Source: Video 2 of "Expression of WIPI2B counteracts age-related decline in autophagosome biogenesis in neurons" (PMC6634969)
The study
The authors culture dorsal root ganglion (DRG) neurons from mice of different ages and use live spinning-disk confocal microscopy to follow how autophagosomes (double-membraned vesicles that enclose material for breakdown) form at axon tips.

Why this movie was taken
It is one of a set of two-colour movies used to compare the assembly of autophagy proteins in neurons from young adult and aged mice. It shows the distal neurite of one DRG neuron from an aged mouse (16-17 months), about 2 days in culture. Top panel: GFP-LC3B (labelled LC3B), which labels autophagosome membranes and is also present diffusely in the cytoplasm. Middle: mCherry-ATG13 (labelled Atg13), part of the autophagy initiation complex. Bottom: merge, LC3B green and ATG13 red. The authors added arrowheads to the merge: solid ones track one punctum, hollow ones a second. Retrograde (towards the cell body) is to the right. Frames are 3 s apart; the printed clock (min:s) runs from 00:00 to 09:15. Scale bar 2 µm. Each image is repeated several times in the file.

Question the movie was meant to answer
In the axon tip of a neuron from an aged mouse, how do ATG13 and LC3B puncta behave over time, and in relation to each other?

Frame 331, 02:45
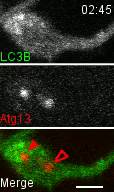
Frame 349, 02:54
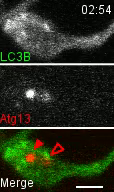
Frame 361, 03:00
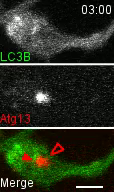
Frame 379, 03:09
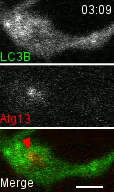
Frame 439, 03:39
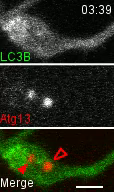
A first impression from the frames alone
ATG13 assembly persists about 390 s with no LC3B punctum or ring and is still present at the end. Seen: the second site stands out at 02:45 and is still compact at 09:15. It dims only briefly, wanders locally and never gains an LC3B excess. Known: in productive events ATG13 normally leaves within minutes as LC3B loads. Inference: initiation is blocked after ULK1-complex clustering but before stable LC3B attachment. LC3B puncta elsewhere in the same swelling make a general lack of visible LC3B structures unlikely, so the block may be local to the site. Age cannot be named as the cause from one neuron.

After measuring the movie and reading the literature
Long-lived autophagy start site never gains LC3B
In the axon tip of one neuron from an aged mouse, a cluster of the autophagy-starting protein ATG13 stays for about six minutes without gathering the membrane marker LC3B, which is the "stalled" event this movie was published to show.

Autophagosome assembly at an axon tip normally runs as a relay: the ATG13-containing complex gathers, LC3B loads onto the growing membrane, and ATG13 leaves. The first reader noticed a second ATG13 spot in an aged mouse neuron that stays and never acquires LC3B. It is really there, and it is what this movie was published to show.

What could not be tested comes first. One two-colour movie of one neuron cannot show the cause, the blocked step, or any effect of age, and there is no z-stack. The spot touches the first one at 02:57-03:21, so its identity across that interval is inferred.

From 03:24 to 09:15 it was followed in 118 of 118 distinct images, 351 s, never weaker than 48 background SDs. The reader's 390 s depends on bridging the contact. LC3B exceeded threshold in 0 of 118 images and averaged 14% below its surround. The first site also crossed threshold in none of the 104 images measured. A punctum somewhat dimmer than the movie's own would have been seen, but a very faint one would not be called in single frames.

The same measure finds LC3B gain in 2 of 2 productive movies, Videos 1 and 8. At labelled stalled sites LC3B stays near zero in 2 of 3: Video 4, aged, and Video 5, young adult. Video 7 goes against a clean repeat: its mean is +0.29, among adjacent LC3B puncta that the measure cannot separate.

The source paper reports all of this. Video 2 is titled as stalled biogenesis, Fig 3B shows these two puncta, Fig 3D plots persistent ATG13 with flat LC3B, and the text defines stalled events as at least 5 minutes without GFP-LC3B. Fig 3 supplement 1 shows stalled and productive sites in the same tip, which supports the reader's idea of a local block. The paper also made the counts and marker tests the reader proposed. It places the block later: stalled sites can hold the LC3 conjugation machinery and often other Atg8 family members while lacking LC3B. Which of those sit at this spot is untested.

An aggregate of overexpressed ATG13 cannot be excluded for this bright spot, though endogenous ATG13 is reported at stalled sites.

One residue remains: the shallow LC3B dip partly follows the spot. It is absent at 3 of 3 other stalled sites measured, so I do not promote it. The nearest known paper is the source itself, and nothing of the main claim is new.

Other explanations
(a) Aggregate of overexpressed mCherry-ATG13: about 0.15 for this spot, and not exclusive of "stalled". For: very bright, partly clipped, dark background. Against: endogenous ATG13 is reported at stalled sites (Fig 5A); low-expressing cells were chosen. Not testable in this movie.
(b) LC3B loads outside the focal plane: about 0.05. For: no z-stack available. Against: ATG13 stays detectable in every image and LC3B puncta are visible in the same plane. Not directly testable.
(c) Identity swap during contact at 02:57-03:21: about 0.15. It would leave one site lasting at least 351 s.
(d) Channel misregistration hides LC3B: about 0.03. Over offsets of -3 to +6 px in x and -3 to +3 px in y around the registered position, the largest mean excess is +0.08, far below real puncta.

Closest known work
PMC6634969 (opened; source): the same movie, the same two puncta, the same conclusion, with population counts and the follow-up markers the reader proposed. Nothing of the main claim is left as new. PMC8143212 (opened, passages): ATG13 rises and falls steeply in starvation-induced autophagy and shows repeated peaks in mitophagy; different cells, and events that proceed. PMC4104028 (abstract only): WIPI2b recruits ATG12-5-16L1 for LC3 conjugation. PMC11387628 (abstract only): ULK1 phosphorylation regulates WIPI2b at phagophores.

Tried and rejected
An LC3B-free zone as a general feature of stalled sites: rejected, present in this movie, absent at 3 of 3 other stalled sites. Poor sensitivity as the reason for no LC3B: rejected for puncta near the movie's own brightness, not for very faint ones. Lifetime corrected to 351 s unbroken. Against a clean repeat: Video 7 LC3B exceeded 0.5 in 51 of 201 images, in a crowded tip where it cannot be assigned. Video 5's last window shows ATG13 and ATG9 falling to 0.50 and 0.26, possibly a lost track. In Video 8 the panel is labelled Atg5 although the caption says mCh-ATG13, and its track jumps about 23 px around 36 s, so only the rise from that time on is one site. Video 1's track before 02:42 jumps several pixels. Videos 3 and 6 not opened (limit of 5). Searches found no independent neuron paper with this event; they cover titles and abstracts only.

